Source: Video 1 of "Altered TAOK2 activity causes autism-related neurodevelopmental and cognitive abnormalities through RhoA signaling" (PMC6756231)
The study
The authors study the autism-linked gene TAOK2 using Taok2 heterozygous and knockout mice, cultured mouse neurons and patient variants, and ask what it does in behaviour, brain structure, dendrites, spines and synapses.

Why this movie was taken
It belongs to the spine motility assay in cultured cortical neurons, in which Taok2 is acutely silenced by short hairpin RNA (shRNA). Left panel, labelled Control: neuron expressing control shRNA. Right panel, labelled TAO2 shRNA: neuron expressing shRNA against TAO2. Both are at 14 days in vitro and also express a membrane-bound (palmitoylated) GFP, which outlines the dendrite and its protrusions (filopodia and spines). The display is grey with dark signal on a light background, so GFP appears dark. Widefield epifluorescence, 60x objective (NA 1.4), one image every 2 s for 5 min (150 frames). No clock or scale bar is visible in the frames supplied, and no scale is stated for this movie.

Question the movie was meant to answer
How do the dendritic protrusions behave over 5 min in each condition, and does their movement differ between control and TAO2 shRNA neurons?

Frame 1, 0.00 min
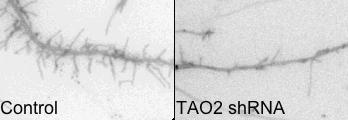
Each dendrite is a microtubule-supported shaft that puts out actin-filled protrusions, the sites where excitatory synapses can form. In other cultured neurons, actin polymerising at filopodial tips pushes the membrane out, while retrograde flow and disassembly pull it back within seconds to minutes. Such probing helps filopodia find axons, and those that gain stable contact can mature into headed, less mobile spines. TAOK2 is a serine/threonine kinase; in hippocampal neurons, knocking down TAO1 and TAO2 together gave more filopodia and fewer spines, though two shRNAs against TAO2 alone gave no filopodial gain (PMC4407996). Palmitoylated GFP shows the membrane outline, not actin or synapses.

At 14 days in vitro, the control dendrite carries a dense fringe of mostly slender protrusions, some bent or branched, with few clear heads, so many still look filopodial. The TAO2 shRNA dendrite is thinner and much more sparsely covered: it has one long filopodium, a thicker oblique protrusion beside a thin one, a stub on the opposite side, and near the far end a faint tall upright protrusion with a short one beside it. Such sparseness is not the filopodial excess reported for combined knockdown, and these single segments may differ in branch order, calibre or health. A still frame cannot show motility; the next frames will test which protrusions extend, retract or persist.

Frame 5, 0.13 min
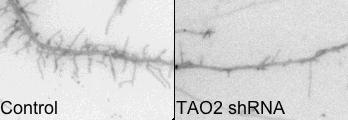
In these first 8 s, the control protrusions mostly change shape rather than number. Several slender ones flex or kink while staying attached to the shaft: the outer part of the hooked filopodium bends into a new curve, and neighbouring long ones become more wavy. Bending this fast fits small rearrangements of a flexible actin core, through polymerisation, retrograde flow or myosin pull, though membrane GFP cannot separate these from passive bending.

The TAO2 shRNA dendrite keeps its long filopodium at nearly the same length, and its oblique protrusions and stub also persist. The fingers at the end of the separate neurite above it shift shape and visibility, but largely recover their starting arrangement, so I cannot call this growth or retraction. Thin processes here are faint, and focus or noise could mimic small length changes.

No protrusion is clearly gained or lost in either neuron, and 8 s is too short to tell whether knockdown alters motility.

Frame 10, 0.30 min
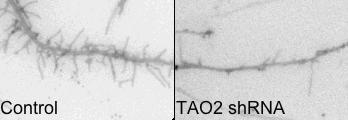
The TAO2 shRNA neuron now shows its first clear protrusion movements. Near the end of the dendrite opposite the long filopodium, the tall upright protrusion extends, reaching visibly farther from the shaft by 0.30 min, so tip polymerisation probably outpaces retrograde flow there. Beside it, the short upright protrusion shrinks to a nub within about 2 s, then partly regrows. The stub on the other side of the shaft becomes blunter, and the thicker oblique protrusion shortens beside its thin neighbour. At the tip of the separate neurite the fingers shorten slightly and the tip becomes denser, but two remain distinct, so this is a small adjustment and not a withdrawal. The long filopodium persists, bending slightly with little length change.

The control protrusions keep flexing: the hooked filopodium's outer part becomes more angular, but most stay attached and similar in length.

The few knockdown protrusions are therefore not frozen, and some change length quickly. Whether they move more than control needs longer tracking; faint tips can also drift out of focus.

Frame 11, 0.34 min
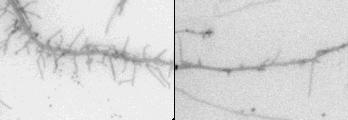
Over about 2 s, the TAO2 shRNA dendrite changes only subtly. A low swelling on its upper side, between the stub and the oblique protrusions, becomes a clearer bump. This could be a small patch of actin assembly starting a protrusion, but it needs to persist or lengthen before I would call it a new filopodium. The thicker oblique protrusion looks slightly shorter, with a denser tip, and the nubs opposite its base flatten together. These changes are close to the flicker of such faint membrane. The stub, the long filopodium and the short fingers at the neurite tip persist.

The control dendrite keeps its dense fringe, including the hooked filopodium, with no clear gain or loss.

The neurites now visible below both dendrites were covered by the captions, so they are not new growth. This interval does not yet separate the two conditions.

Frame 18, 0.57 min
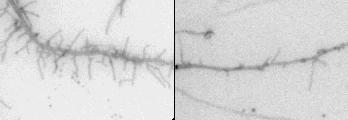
The TAO2 shRNA neuron is rebuilding its protrusions more than changing how many it has. At the tip of the separate neurite, two distinct fingers persist until about 0.40 min, draw together by 0.44 to 0.50 min and curl into a loop by 0.57 min, probably through local actin turnover and bundling.

On the main dendrite, the long filopodium begins to withdraw, losing about a tenth of its length by 0.57 min, most clearly after 0.47 min, which suggests that disassembly and retrograde flow now outpace tip polymerisation. A short process at its base lengthens over the same seconds, and so does the tall upright protrusion at the opposite end, so neither focus nor a shared signal explains all three. The earlier low bump persists as a small projection, supporting a nascent protrusion. The short upright protrusion thins and fades, while the stub across the shaft remains.

The control dendrite also moves: one short, thick protrusion below the shaft becomes longer and thinner, by roughly a quarter so far, and the hooked filopodium bends again, while most neighbours stay anchored. Both neurons are motile, so comparing them needs measured length changes per protrusion.

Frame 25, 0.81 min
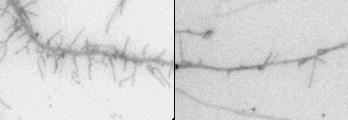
The TAO2 shRNA dendrite is starting a new protrusion while remodelling older ones. A swelling in the shaft near the long filopodium broadens by about 0.64 min, bulges to one side by 0.67 to 0.74 min, and then sends out a short, tapered finger by 0.81 min. This sequence fits local actin assembly, perhaps a branched patch feeding a filopodial bundle, although GFP shows only membrane. Close by, the thin oblique protrusion steadily shortens as its thicker neighbour lengthens and slims, so growth and withdrawal occur side by side and are set locally. The long filopodium keeps shortening, to about three quarters of its starting length. The earlier low bump is now less distinct, weakening its reading as a nascent protrusion. The separate neurite's looped tip opens into a small tuft.

In the control, the hooked filopodium proves to be a straight stem with a side branch near its tip. The junction slides toward the dendrite from about 0.70 min while the branch's far end stays put, so the branch turns from level to oblique. Retrograde actin flow within the stem could carry it. The lengthening protrusion below the shaft peaks near 0.75 min; most others keep their length. Length changes look more widespread after knockdown here, but with so few protrusions this remains only suggestive.

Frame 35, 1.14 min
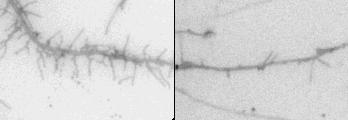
The TAO2 shRNA dendrite now withdraws the finger it had just put out while growing others within a short stretch of shaft. The tapered finger seen at 0.81 min shortens, and its swollen base flattens from about 0.97 min, leaving a small nub by 1.14 min. It was therefore a short-lived attempt, probably a local actin patch that disassembled without stabilising. Beside it, the long filopodium swings upright and keeps shortening, to about 60% of its first length, while the short process at its base lengthens steadily. Opposing changes this close together favour local control of actin over a focus shift, although tilt could exaggerate the shortening. Across the shaft, a rounded swelling flattens into an angular, pointed edge, perhaps a small lamella-like sheet. The stub farther along lengthens slightly.

In the control, a filopodium on the steep part of the dendrite starts to lengthen near 0.97 min, the protrusion that had grown below the shaft shortens again, and the side branch's junction reaches its closest point to the dendrite near 0.9 min and then slips partway back. Most neighbours persist. Control protrusions thus also grow, retract and slide, so this interval alone does not establish a knockdown effect.

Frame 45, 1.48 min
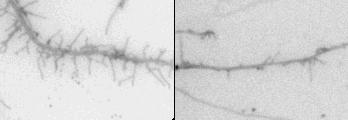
The TAO2 shRNA dendrite now reverses several of its recent movements. The process at the base of the long filopodium, which had been lengthening, holds and then shortens, most clearly after 1.38 min. A dense knob gathers at its root around 1.31 to 1.38 min and then disperses, while short, fine points appear along the adjacent shaft by 1.48 min. Local actin may be redistributing there, but the points are too new to call filopodia. The long filopodium stops shortening: its middle fades at 1.24 min and returns with the tip in nearly the same place, so the fading was probably focus or noise. The angular, lamella-like edge becomes lower and rounder, the thicker oblique protrusion shortens and thins, and the separate neurite's tip spreads fingers again.

In the control, the filopodium on the steep part of the dendrite finishes a growth spurt by about 1.34 min that leaves it roughly half longer than at the start, and it then holds. An oblique protrusion beside the curled one sprouts a short side twig from about 1.31 min, making a fork, which could be local actin branching off its bundle. Most others stay anchored. Knockdown protrusions switch between growth and withdrawal within tens of seconds, but control ones grow and branch too.

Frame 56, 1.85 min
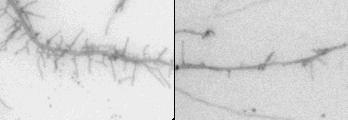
The TAO2 shRNA dendrite again runs growth and withdrawal side by side. The thicker oblique protrusion lengthens and becomes denser from about 1.61 min, while its thin neighbour, the longer of the two at 1.48 min, shortens and is barely detectable by 1.85 min. Actin assembly is probably favoured in one and disassembly in the other, though a filopodium this thin could also fade by leaving focus.

Near the long filopodium, the shaft broadens at 1.54 min, resolves into a short, dense finger by 1.68 to 1.71 min, and then shortens to a blunt nub. A protrusion attempt thus recurs close to the site of the earlier failed one, suggesting a local actin-rich site that does not stabilise. Across the shaft, the rounded edge sends out points from 1.78 min, consistent with renewed lamella-like activity. The long filopodium keeps its length, and the separate neurite's tip compacts again.

In the control, a few upper protrusions straighten, but most stay anchored at similar lengths. The contrast remains suggestive.

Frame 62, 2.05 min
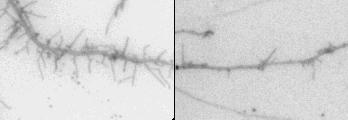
The TAO2 shRNA dendrite is withdrawing one set of membrane projections while the swelling across the shaft redistributes its own. The blunt nub near the long filopodium narrows from about 1.91 min and is nearly level with the shaft by 2.05 min, leaving only fine points. A second attempt at this site has therefore failed, which supports local actin that assembles repeatedly without stabilising. The short process beside the long filopodium also shortens. Across the shaft, the swelling loses its point on one side and compacts as a small spike emerges on its other side from 1.98 min, so its lamella-like activity probably shifts rather than stops. The thicker oblique protrusion keeps lengthening and slims into a straight finger, suggesting net tip assembly; its thin neighbour is reduced to a short nub. The long filopodium persists.

In the control, the side branch stays parked on its stem, and a short protrusion below the dense cluster darkens and begins to lengthen by 2.01 to 2.05 min, while most others keep their length. Turnover again looks more widespread after knockdown, but this remains one segment per condition.

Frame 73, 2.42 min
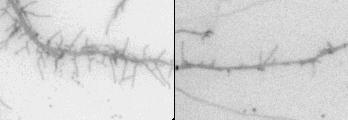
The TAO2 shRNA dendrite starts a new filopodium beside the oblique finger. It emerges at about 2.08 min from the compact nubs at the finger's base, on the flank away from the old thin neighbour, which persists only as a nub. It stands upright and nearly at full height by 2.11 to 2.15 min, then fades around 2.32 min and is clear again by 2.42 min, so focus probably caused the dip. Growth within a few seconds fits fast tip polymerisation. The finger itself lengthens until about 2.3 min, so one protrusion need not grow at the other's expense. Near the tall upright protrusion, the thickened shaft edge flattens by about 2.21 to 2.28 min, then sends up small spikes by 2.35 to 2.42 min, too young to call filopodia. The swelling farther along keeps its spike. The long filopodium, steady until about 2.3 min, loses roughly a quarter of its remaining length by 2.42 min. The separate neurite's tip loosens into short fingers.

The control dendrite also grows: the protrusion below the dense cluster nearly doubles in length and reaches the far end of the parked side branch by about 2.35 min. Most neighbours stay anchored, but this clear control growth tempers the suggested contrast in motility.

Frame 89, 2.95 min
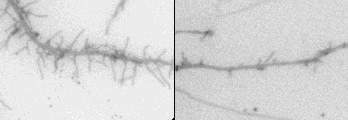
The TAO2 shRNA dendrite is now mostly withdrawing protrusions, at different times at different sites. The long filopodium loses its outer part by about 2.52 min and then holds at roughly a third of its first length. The tall upright protrusion near the opposite end starts to withdraw at about 2.55 min and loses about half its length by 2.95 min, while membrane gathers into a dense triangle at its base, perhaps as the shrinking process returns membrane and actin to the shaft. The newest upright filopodium sinks back to a short remnant, less than a minute after it emerged, and the oblique finger shortens. This staggering fits local loss of tip polymerisation against continuing retrograde flow better than one focus shift.

Assembly has not stopped: a small fan of spikes rises between the tall upright protrusion and the stub at 2.48 min and is gone by about 2.75 min, and a dense nub gathers beside the long filopodium from 2.85 min, close to the earlier failed attempts.

In the control, the newly grown protrusion below the cluster keeps its tip against the far end of the side branch, by contact or overlap, and stops lengthening. Most others stay anchored. Both neurons remain motile; the more widespread withdrawal after knockdown is still suggestive.

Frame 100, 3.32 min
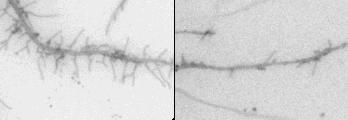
The TAO2 shRNA dendrite returns to outgrowth at its long filopodium while reshaping the membrane beside it. The filopodium is barely visible at 3.02 and 3.15 min, but from 3.19 min it stands out as a clear process that reaches farther than at 2.95 min. Renewed tip polymerisation probably extends it, though its fading and return mean the withdrawal I described earlier may have been partly loss of focus. Next to it, the dense nub flattens by 3.09 min, broadens again by 3.15 to 3.19 min, then slants into a small point, consistent with recurrent local actin assembly. The swelling across the shaft raises its spike and the stub lengthens slightly, while a small spike near the upright protrusion sinks into a low, uneven edge. The oblique finger largely keeps its length.

In the control, a slender filopodium on the steep part of the dendrite extends steadily, most clearly after 3.15 min, while most neighbours stay anchored. Sustained growth thus occurs in control too, further tempering any contrast in motility.

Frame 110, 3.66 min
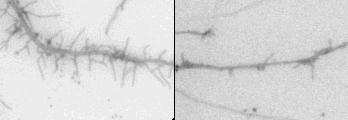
The TAO2 shRNA dendrite keeps extending its long filopodium while reorganising membrane at its base. The filopodium swings from slanted to nearly upright and reaches about a fifth farther from the shaft by 3.66 min, so the outgrowth seen earlier continues. Beside it, a thin slanting process persists while the area at its base gathers into a broad, pointed swelling, which fits local actin reassembly at a site that has repeatedly been active. Near the tall upright protrusion, the uneven edge compacts into a dense mound from about 3.52 min. The oblique finger and the stub persist, and the separate neurite's tip spreads again.

In the control, the side branch that had been parked for about 2 min is carried toward the dendrite. Both its attachments, one on its stem and one on the filopodium that grew to meet it, slide rootward together between about 3.2 and 3.6 min, from roughly two thirds of the stem's length to one third, while the stem's tip stays still. Retrograde actin flow or myosin pulling within the two filopodia could drive this, and the joint movement suggests a real attachment between them. The filopodium on the steep part of the dendrite peaks near 3.5 min at more than twice its starting length. A knob at the base of one oblique filopodium becomes denser and rounder, perhaps a head-like swelling. Most others stay anchored.

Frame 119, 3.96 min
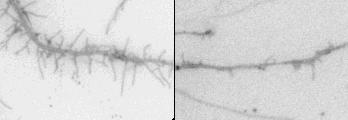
The TAO2 shRNA dendrite is turning the broad swelling beside its long filopodium into a blunt protrusion. The slanting process reaches out further at 3.69 min, but its fine points merge into a flatter, sheet-like edge by 3.83 min. A rounded bulge then grows from this edge and stands apart from the filopodium base by 3.96 min. A shift from bundled to branched actin is a plausible cause, but the bulge is not yet a spine head, and earlier attempts here collapsed. The long filopodium peaks near 3.83 min, at about 60% of its first length, and then shortens again. The oblique finger shortens while a nub beside it grows, and the spike on the swelling across the shaft falls back.

In the control, the filopodium below the cluster lengthens steadily to nearly three times its starting length, well past the side branch it had carried inward. The filopodium on the steep part of the dendrite retracts from about 3.7 min, losing most of its last gain, so that growth was not stabilised. From about 3.72 min a faint process also reaches from another filopodium below the shaft toward its neighbour. The knob becomes less dense, weakening my head-like reading. Control protrusions thus also reverse, and any knockdown difference still needs measured rates.

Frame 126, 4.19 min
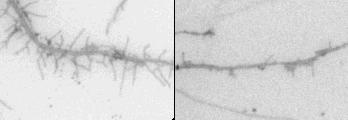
The TAO2 shRNA dendrite is expanding the bulge beside its long filopodium into a broad lamella-like sheet instead of pinching it into a spine head. The bulge widens by about 4.03 min, becomes a triangle by 4.09 min as its bulk shifts along the shaft away from the filopodium, then draws out a point and shows fine ribs by 4.19 min. Branched actin probably spreads the edge while bundles form within it, though membrane GFP cannot show either. This attempt has lasted longer than the earlier ones here, so the site can sustain assembly for a while. The long filopodium persists. Across the shaft, the swelling sharpens to an angular edge as its spike slims. The stub, stable until now, begins to spread at its end from about 4.16 min.

In the control, the faint process that had reached toward a neighbour below the shaft firms up into an oblique strut. By 4.09 to 4.13 min it runs from the side of one filopodium to the tip of the next, which keeps its own length, so a side branch has probably bridged them, by contact or overlap. The long filopodium below the cluster starts to shorten from about 4.0 min. Most others stay anchored; control shape changes remain substantial.

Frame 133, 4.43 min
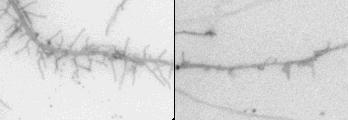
The TAO2 shRNA dendrite is drawing its lamella-like sheet out into a single tapered protrusion and starting a second swelling nearby. The sheet is a broad triangle until about 4.23 min, then narrows along the shaft and lengthens, ending in a dense point by 4.43 min. A likely cause is actin bundles converging at one tip while the branched network beside them disassembles. With its wide base and pointed end, it is still not a spine head. Between it and the long filopodium, the shaft edge bulges from about 4.26 min and spreads into a low, scalloped ruffle, so local assembly is extending toward the filopodium base; the filopodium keeps much the same length. The stub, hardly changed for four minutes, spreads into a forked, fan-like end by 4.30 to 4.36 min and then narrows again. The oblique finger curls over.

In the control, a thin veil of membrane fills the space between two filopodia near the shaft, where the inward-moving side branch had ended, and condenses against one of them from about 4.36 min; branched actin may spread it. The strut nearby thickens where it meets its neighbour, and the long filopodium below the cluster keeps shortening. Sheet-like remodelling is therefore not unique to knockdown.

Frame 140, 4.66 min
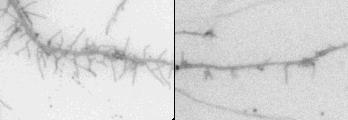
The TAO2 shRNA dendrite completes the conversion of its lamella-like sheet into a filopodium while starting another protrusion elsewhere. The tapered protrusion first lengthens and keeps a broad base, then the base empties from about 4.50 min, leaving a thin, straight process by 4.60 min that persists. Actin bundles probably held the tip while the branched network beside them disassembled. This site, where earlier attempts collapsed, can therefore produce a filopodium lasting at least seconds.

Next to it, the ruffle gathers into a dense, compact mass at the base of the long filopodium, which stays. Between the stub and the upright protrusion, a small finger emerges by 4.46 min and splays into a forked tip by 4.60 to 4.66 min, so assembly has begun at a new site. The spike on the swelling across the shaft, present since about 2 min, finally withdraws.

In the control, the strut does not let go: it still crosses its neighbour's tip, and from about 4.50 min a dense process grows out beyond the crossing, either the strut's own tip or the neighbour's. Nearby, the long filopodium below the cluster bends and shortens further. Most others stay anchored. New growth thus continues in both neurons, and the contrast remains suggestive.

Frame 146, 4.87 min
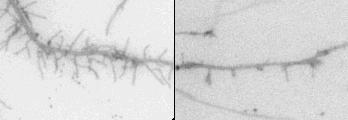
The TAO2 shRNA dendrite holds its newest filopodium while gathering the membrane beside it into the root of the older one. The compact mass shifts along the shaft from about 4.73 min and by 4.87 min tapers into a triangle whose point continues into the long filopodium. Branched actin is probably reorganising toward that root, perhaps supplying a bundle. The filopodium made from the sheet stays about as long, though it tilts and its base widens slightly from 4.83 min. It has now outlasted the earlier collapsed attempts here.

The forked finger draws its branches together from about 4.73 min, leaving a thin stalk with a dense end by 4.83 to 4.87 min. This looks head-like, but seconds of shape cannot show a mature spine. The upright protrusion shortens and fades at the end, where focus may contribute.

In the control, the process beyond the strut's crossing keeps lengthening and curves away from the shaft, while the bridging part thins, and the filopodium below the cluster is down to little more than half its peak length. Most other protrusions stay anchored at similar lengths. A larger share of the few knockdown protrusions is changing, but the largest single changes are of similar size in both neurons, so the comparison stays suggestive.

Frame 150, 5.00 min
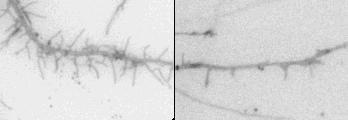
The TAO2 shRNA dendrite turns its newest finger into a slender filopodium instead of a spine. The dense, wedge-shaped end at 4.87 min narrows from about 4.93 min, and by 5.00 min the process is thin, straight and slightly longer, which weakens my head-like reading. Actin is probably being drawn into a single bundle as the broader tip network disassembles. The triangular mass at the root of the long filopodium flattens back along the shaft, leaving the filopodium faint, so it did not clearly feed outgrowth. The filopodium made from the sheet persists, with a wider base and a slightly shorter tip. The upright protrusion is distinct again, so its recent fading was probably partly focus.

In the control, the curved process beyond the former strut persists to the end, while the bridge behind it is faint, and most protrusions stay anchored. Over 5 min both neurons grow, retract and branch protrusions; in control this involves a few of many, after knockdown nearly all of the few. This fits impaired stabilisation, though one segment per condition cannot establish it.

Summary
Dendrites explore their surroundings with actin-driven protrusions, and stable contact can turn some of these into spines. Palmitoylated GFP shows only their membrane outline, so the actin mechanisms here are inferred. The control dendrite kept a dense fringe, mostly anchored: of ten isolated protrusions followed, seven kept their length within about a quarter. The rest moved a lot. One below the shaft grew from 2.0 min to nearly three times its length by 4.0 min, then lost almost half; one on the steep part more than doubled by 3.5 min and partly retracted. A side branch parked for 2 min was then carried toward the dendrite (3.2–3.6 min), and a new strut bridged two filopodia from about 4.1 min.

The sparse TAO2 shRNA dendrite remodelled nearly all its protrusions. Its long filopodium shrank to about a third by 2.5–3.1 min, regrew to about 60% by 3.8 min and ended near half. The tall upright protrusion lost about half its length after 2.5 min. The oblique finger grew until 2.3 min, then dwindled, and an upright filopodium beside it appeared at 2.08 min and was gone by about 3.2 min. Beside the long filopodium, protrusions formed and collapsed at about 0.8 and 1.7 min; a later bulge became a sheet by 4.19 min and a filopodium by 4.60 min. Another finger emerged at 4.46 min. The stub and a compact pair of nubs persisted, but no new headed spine formed.

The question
The movie answers this partly. Both neurons have motile protrusions, and the largest single excursions are similar in size: control protrusions too grow, retract, branch and slide (2.42, 3.52, 4.03, 5.00 min). The difference is in the share that moves. Most control protrusions hold their length, whereas nearly every one followed after TAO2 knockdown changed by about half or more, or appeared or vanished: compare 0.00, 0.81, 2.42, 3.96 and 5.00 min. This suggests less stable protrusions, consistent with impaired stabilisation, and does not show that individual ones move faster. In other work, combined TAO1/2 knockdown gave more filopodia and fewer spines (PMC4407996); the sparseness here differs and may reflect the segment chosen. Crowding may hide control turnover, while focus and noise affect thin knockdown processes. One segment per condition, differing in calibre and protrusion density, cannot establish an effect of knockdown.

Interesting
1. The knockdown dendrite repeatedly used one short stretch beside the long filopodium (0.81, 1.7, 2.9, 3.7–4.6 min). This could be a persistent actin-nucleating site. The recurrence is fairly certain; its cause is not. Image F-actin, Arp2/3 and microtubule tips together with the membrane, and compare hotspot frequency in control and rescued neurons.

2. A filopodium arose from a sheet that narrowed and emptied at its base (4.09–4.60 min). Branched actin may have converged into bundles. I am confident of the shape change in this one case, but the mechanism is a guess. Image fascin and Arp2/3, and inhibit Arp2/3 or formins acutely.

3. A control side branch sat still on its stem for about 2 min, then slid rootward with its contact on the neighbouring filopodium, from about two thirds to one third of the stem's length in about 25 s (3.2–3.6 min), while the stem's tip stayed still. Retrograde actin flow gripping the branch, or myosin pulling, could do this. The movement is certain; the motor is a guess. Track actin speckles in the stem, and block myosin II or actin turnover during such slides.

